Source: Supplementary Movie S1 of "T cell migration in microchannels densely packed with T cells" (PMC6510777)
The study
The authors fill PDMS microchannels (4 µm high, about 1.5 mm long, 15 to 80 µm wide) with activated mouse T cells (from DO11.10 T cell receptor transgenic mice) at high density, as a model of cell-dense lymphoid organs, and measure how the cells move in channels of different widths and in media of different tonicity.

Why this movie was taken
It is the representative example for the narrowest channel, 15 µm wide, coated with ICAM-1, in normal medium. Grey is fluorescence of DiI, a membrane dye applied so that labelling is uneven and gives speckles that can be tracked. Red arrows are local velocity vectors calculated from the images by particle image velocimetry (PIV); they are not a stain. Single panel, with the channel's long axis apparently horizontal. Widefield epifluorescence, 40x objective, one frame every 15 s; the printed clock (mm:ss) runs from 00:00 to 04:45 over 20 frames. Imaging began at least 9 h after seeding, away from the channel ends. Scale bar 15 µm.

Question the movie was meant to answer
How do T cells move, in speed and direction, inside a 15 µm wide channel packed with other T cells?

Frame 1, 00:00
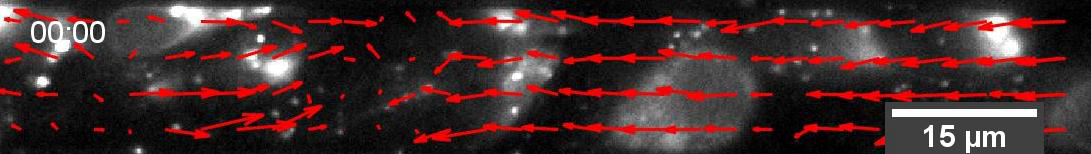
Activated T cells fill a channel 15 µm wide and 4 µm high, so each cell is flattened between roof and floor and only one or two fit side by side. From other work, a T cell crawls by polymerising actin at its front and contracting myosin at its rear; its integrin LFA-1 can grip the ICAM-1 coating, and confinement also lets it push on walls and neighbours. Here those neighbours are motile too, so the question is whether crowded cells jam, slip past one another or move as a group, and how fast.

The cells are already moving, but not all the same way. Along the longer stretch, which includes a large, smoothly stained cell roughly 15 µm long, PIV vectors run parallel to the walls and agree across nearly the full width, so neighbours there are moving together. A shorter group, including a cell hugging one wall, heads toward them, and between the two the vectors shrink and scatter, suggesting that opposing streams meet and stall. Behind that shorter group, vectors over a speckled cell point away from it, in the longer stream's direction, so the group may be a small minority within mostly one-way traffic.

DiI marks some cells as bright speckles and others faintly, so dark stretches are probably occupied by poorly labelled cells. One frame cannot show whether the meeting point will jam, let cells pass or reverse one stream.

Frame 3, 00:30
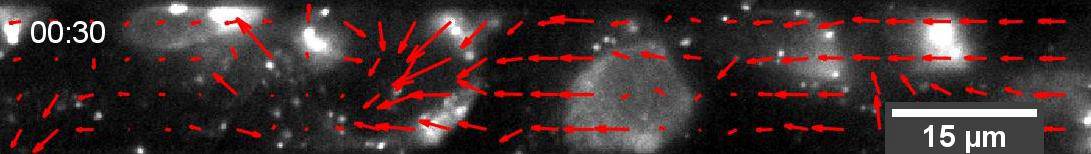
The two streams are closing on each other, and neither has given way yet. The shorter stream's leading cell carries its DiI patch forward about 4–5 µm in 30 s (roughly 9 µm/min) while edging toward one wall, and the wall-hugging cell behind it moves the same way by about 3 µm. Most PIV vectors around these cells have shrunk or scattered by 00:30, but the leading patch's own displacement shows it has not stalled. The longer stream keeps coming: the brightly labelled cell farther back covers about 6 µm, or roughly 12 µm/min, so crowding has not stopped these cells.

Near the meeting zone, the front of the longer stream turns obliquely toward the opposite wall, as if the cells were sidestepping. Actual passing is not yet visible.

The large cell just behind shortens and rounds up as its rear gains on its slowing front. It is probably being squeezed between the cells ahead and behind, though its own rear contraction would look similar. Tiny vectors inside it do not mean it has stopped, because its smooth stain gives PIV little texture to track.

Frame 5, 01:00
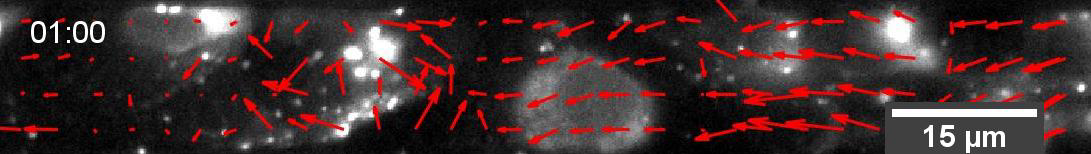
The opposing T cells are now slipping past each other instead of jamming. The shorter stream's bright DiI patch advances about 7 µm in 30 s (roughly 14 µm/min) along one wall. Speckles on the longer stream's leading cell travel about 10 µm the other way and by 01:00 have crossed to the patch's far side. That cell's speckled trailing edge sweeps in obliquely along the opposite wall, so the two probably share the width by narrowing side by side, each with traction on the walls, ICAM-1 or its neighbour. PIV vectors scatter there, probably because opposing speckles mix.

The second member of the shorter stream has turned round. The wall-hugging cell, which was moving with that stream, stops and then creeps back about 1 µm, its nucleus-like outline now ahead and its DiI patch behind. Contact with the longer stream may have repolarised it or pushed it back; the movie cannot separate these.

The large cell follows at about 8–10 µm/min, its front no longer slowing as it presses toward the speckled trailing edge's wall. The bright cell farther back keeps a similar pace, so slow and fast cells coexist.

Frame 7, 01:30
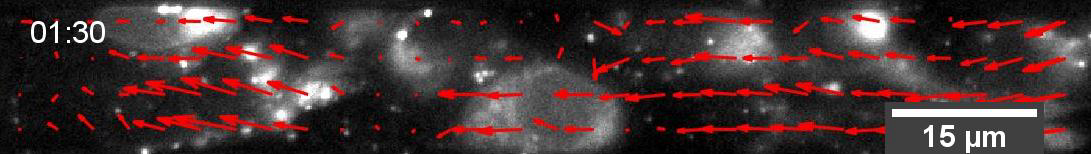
The longer stream's leading cell has now passed the oncoming cell, so even in a 15 µm channel a head-on encounter cleared within about a minute. Its speckled trailing edge pulls away at about 15 µm/min, and PIV vectors there switch from scattered to long and aligned. That supports my reading that the earlier disorder came from opposing speckles overlapping, not a stall.

The shorter stream's bright patch still moves the opposite way but slows, covering about 2 µm and then 1 µm per 15 s. It is probably meeting resistance from the large cell, which comes next along the opposite wall. That cell's front advances about 5 µm while its rear gains only 3–4 µm, so it lengthens again, probably extending into space the leading cell has vacated.

Farther back, the bright cell slows to about 6 µm/min. The wall-hugging cell ahead creeps only 1–2 µm while its faster neighbour slides alongside, so cells moving the same way also keep separate speeds.

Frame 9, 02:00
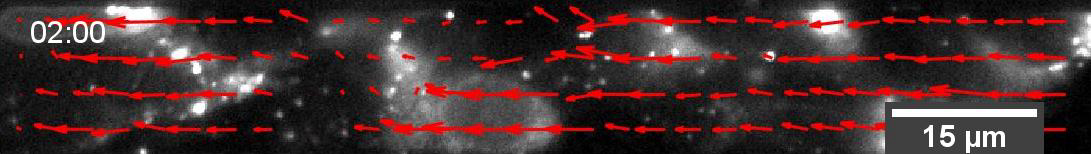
The shorter stream's last forward-moving cell has stalled as the large cell reaches it, so motion along the channel is now nearly one-way. A speckle on the oncoming patch's wall side gains about 2 µm and then under 0.5 µm. The patch's brighter part first stretches obliquely toward the large cell's front, then shifts back about 1 µm. The oncoming cell is probably being squeezed or dragged by the large cell, though it could be repolarising.

The large cell is not visibly held up: its rear advances 3–3.5 µm per 15 s, about 13 µm/min, and its front merges with the patch's stretched edge. The leading cell's trailing edge keeps retreating at 13–16 µm/min.

The wall-hugging cell, which had come with the shorter stream and turned back, completes its reversal: it creeps about 1 µm in 15 s, then covers about 4 µm in the next 15 s in the longer stream's direction, nucleus-like outline first and DiI patch behind. Its slow phase was therefore probably the turnaround itself, followed by regained drive or grip, though a push from its passing neighbour could add to it. Cells farther back move at roughly 7–14 µm/min, so a shared direction still does not mean a shared speed.

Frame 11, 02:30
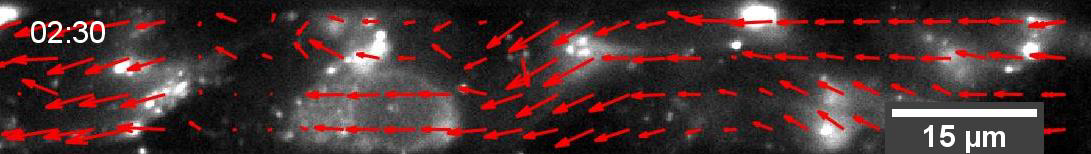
The large T cell is now overtaking the stalled cell, so a second encounter is resolving by sliding rather than jamming. Its rear advances about 5 µm per 15 s, or roughly 20 µm/min, up from 13. Its front keeps pace, so it translates at nearly constant length instead of being compressed from behind. By 02:30 its front has passed the bright patch, which is compact against the opposite wall.

A speckle on that patch now drifts backward by just under 1 µm per 15 s, so the stall has become a slow reversal. Friction from the passing cell probably drags it while its own wall grip resists, though repolarisation remains possible.

The speckled cell behind follows at 17–19 µm/min, and by 02:30 it and its PIV vectors tilt toward the large cell's side, probably because the space vacated there offers less resistance. The bright wall-side cell farther back moves at about 13–15 µm/min, as does the leading cell's trailing edge, so neighbours still keep separate speeds.

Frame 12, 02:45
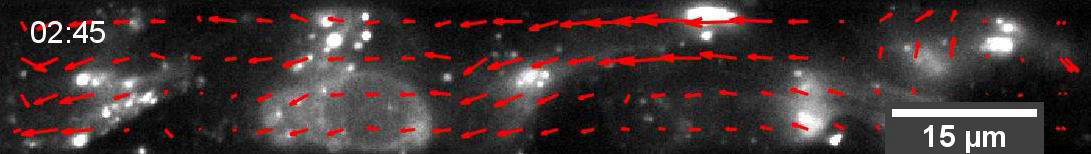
The stalled T cell is now being carried along with the stream it once opposed. Its DiI patch, which drifted back by under 1 µm per step, shifts about 2–3 µm in 15 s and opens into several separate speckles along its wall, with PIV vectors there now pointing the stream's way. The large cell beside it slows to a similar 2.5–3 µm per step (about 11 µm/min), so the two are probably coupled by friction or adhesion, each slowing or pulling the other. Repolarisation of the oncoming cell would look much the same.

The cells behind do not slow with them. The speckled follower covers nearly 6 µm obliquely toward the large cell's wall, closing on its rear, so it may soon be blocked or start pushing. The bright wall-side cell stretches along its wall, its front gaining 5–6 µm and its rear about 4 µm, as if extending into space the follower is leaving. Farthest back, motion is slower, about 10 µm/min, with scattered vectors, so the stream is stretching rather than moving as one block.

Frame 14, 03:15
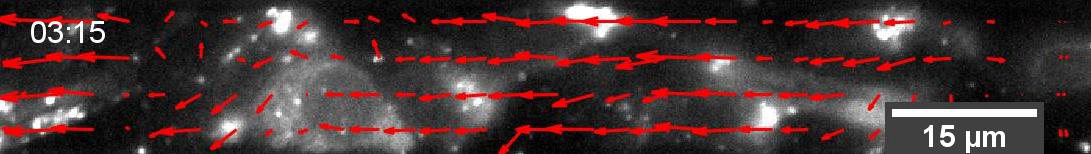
The large T cell has become the slow element, and the stream is bunching behind it. Its rear gains only about 1.5 µm per 15 s (roughly 6 µm/min), and its body spreads across the channel. As predicted, the speckled follower brakes as it closes in, covering nearly 5 µm and then about 2.5 µm.

The former oncoming cell speeds up instead, its DiI patch shifting about 2 µm and then 3.5 µm in the stream's direction. It now outpaces the large cell, so being carried by that cell cannot be the whole explanation; repolarisation, or a push from a poorly labelled cell behind, looks more likely.

Congestion is local: the bright wall-side cell sprints at 28, then 21 µm/min, passing along the wall opposite the follower. Farthest back, a speckled cell covers 6 µm and then 5 µm as it shifts toward that same wall, overtaking slower material nearby. The leading cell still departs at about 15 µm/min, so the slow cell probably lacks drive or grip rather than being blocked by that cell.

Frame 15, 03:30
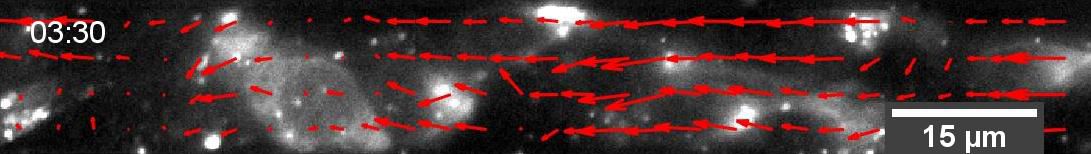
The former oncoming T cell is now moving fast in the stream's direction: its DiI patch covers 5–6 µm in 15 s, about 22 µm/min, while the nucleus-like outline of the large cell beside it gains only about 2 µm. This further weakens passive dragging and fits repolarisation, though a push from unlabelled neighbours remains possible.

Smooth staining continuous with the large cell now slants toward the patch's wall, filling what was darker space. That cell is probably extending its front into room the patch vacated, although the fluorescence could partly be the patch's own cell body overlapping it.

The speckled follower also gains about 2 µm, so it now queues at the large cell's pace rather than visibly compressing it. Slowing has spread backward: the bright wall-side cell drops to about 12 µm/min and the speckled cell farthest back covers about 3 µm, yet a speckle between them still moves near 18 µm/min. Crowding therefore slows some cells while others keep sliding past, and a smoothly stained cell is arriving from behind.

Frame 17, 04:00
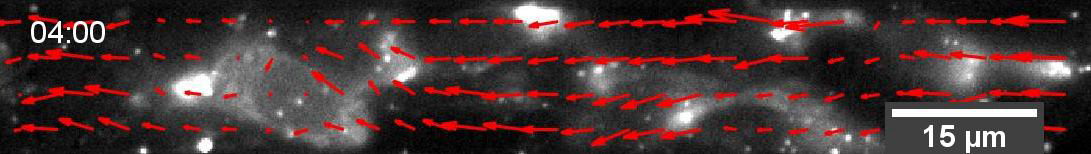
The slow large T cell still holds up the stream, and its neighbours respond by sidestepping. It gains only about 1 µm per 15 s, while the speckled follower swings across its rear toward the opposite wall, covering about 3 µm and then 2 µm along the channel. The follower is probably finding a side with less resistance, though it has not yet passed.

The former oncoming cell's sprint was brief: its DiI patch gains about 3.5 µm while crossing to mid-channel, then about 1 µm, ending compact at the large cell's tapered front. The smooth staining that had slanted toward the wall now tapers to this patch. It is continuous with the large cell and as bright, relative to that cell's nucleus-like outline, as the front cytoplasm it showed earlier, so it is probably the large cell's own front pressed against, or adhering to, the other cell.

Braking is uneven. The bright wall-side cell falls to about 3 µm/min, yet cells behind keep 10–17 µm/min and the smooth arrival about 20, so the stream is compacting without jamming.

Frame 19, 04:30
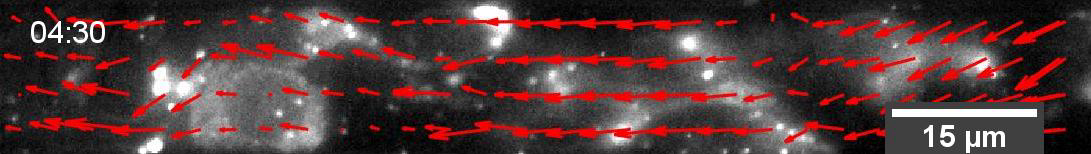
The follower T cell is now overtaking the slow large cell, so the queue is again clearing by side-by-side sliding. Its speckled front gains about 4 µm per 15 s along the opposite wall and by 04:30 lies beside the large cell's rear.

The large cell recovers some speed, its rear gaining just over 2 µm per 15 s (about 9 µm/min), while its tapered front becomes broad and blunt. The former oncoming cell's DiI patch, still moving under 2 µm per step, breaks into separate speckles there; the large cell is probably pressing past or against it. Several speckles within the large cell's outline stay fixed as its edges move, so they are probably stuck to the channel and help explain its tiny PIV vectors.

Congestion eases behind: the bright wall-side cell resumes at 8–10 µm/min, while the smooth arrival slows from about 19 to 14 µm/min. Braking was transient, and movement remains one-way at individual speeds.

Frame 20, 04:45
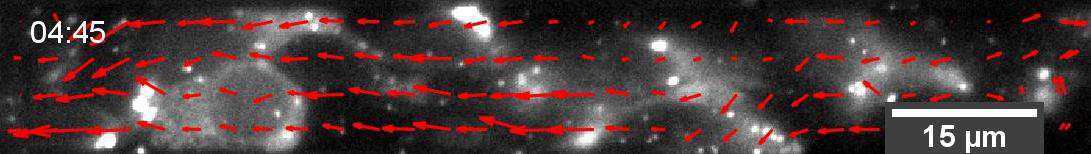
The follower T cell keeps sliding past the slow large cell: its speckled front gains about 4 µm in 15 s and now lies along the large cell's flank, its body curving around that cell's rounded rear. The two still move separately, since the large cell's rear gains only about 2 µm (roughly 9 µm/min). The former oncoming cell's main DiI patch advances by a similar 2 µm, so it stays pressed at the large cell's front.

Behind them, the bright wall-side cell holds about 8 µm/min and its neighbours about 11–14. The smooth arrival moves obliquely across the channel at about 14 µm/min, tapering to a speckled rear tip, probably a retracting uropod. Scattered PIV vectors behind it coincide with newly visible speckles, whose direction one interval cannot establish.

Over these minutes, packed T cells mostly shared one direction but not one speed, and they cleared encounters and queues by deforming and sliding past one another. That suggests self-driven cells loosely coupled by contact rather than a rigid train.

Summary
Activated T cells confined in a 15 µm channel probably crawl by actin-driven extension and rear contraction, with traction on ICAM-1, walls and neighbours; the movie shows their motion but not these forces. At 00:00 a longer stream met a shorter opposing group, which included a wall-hugging cell. By 01:30 the stream's leading cell had slid past the leading oncoming cell, and PIV vectors there became aligned. Both labelled opposing cells reversed. The wall-hugging cell moved against the stream until 00:30, turned by 00:45 and was moving with it at about 17 µm/min by 02:00. The leading oncoming cell stalled beside the large cell around 02:00, drifted backward by 02:30, and by 03:30 was moving with the stream at about 22 µm/min, faster than the large cell. The large cell peaked near 20 µm/min at 02:30, then slowed to 4–8 µm/min between 03:15 and 04:00, and cells behind it bunched. The queue eased as the follower sidestepped and, from 04:30, slid along the large cell's flank. Crowding therefore slowed cells locally and briefly, and they recovered by deforming and changing sides.

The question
The movie answers partly. T cells in this packed channel keep moving, mostly along its axis. Opposing streams are clear at 00:00 and passing by 01:30; from about 02:00 motion is largely one-way. Tracked speckles usually move at about 8–16 µm/min, ranging from near-stalls to brief sprints of 20–28 µm/min. The large cell averages about 10 µm/min overall. Neighbours share direction more than speed: 02:45 and 04:45 show side-by-side cells moving differently. PIV understates smooth cells and blurs opposing speckles, uneven DiI hides some cells, and one channel over five minutes cannot establish typical behaviour, lasting direction or the effect of width.

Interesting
First, two minority cells reversed after meeting the stream (00:30–02:00 and 01:30–03:30). Contact may repolarise minority cells and so align traffic. In other cells, collisions on narrow tracks end in reversal, sticking, walking past or chaining, and neural crest cells mostly reverse (PMC5161303). I am confident of both reversals but only moderately of repolarisation: unlabelled neighbours could push the cells, and the wall-hugging cell already had its DiI patch on the side that became its rear. Imaging an F-actin or myosin reporter in sparsely labelled cells, with immotile neighbours as a control, would separate these.

Second, one slow cell created a temporary queue (03:15–04:00) that cleared by sidestepping. Spare width may protect traffic from jamming. The queue is fairly clear, but this explanation is tentative. Tracking individually labelled cells in channels one cell wide, and with LFA-1 blocked, would test whether width or grip sets queue duration.

Third, several speckles stayed fixed as the large cell's edges moved across them. They were in place at 00:00 and kept their positions throughout, so the cells filmed passing did not deposit them; membrane left by earlier cells or adsorbed dye remains possible. Confidence in a cellular origin is low. Cell-free DiI controls and a genetically encoded membrane marker would distinguish them.

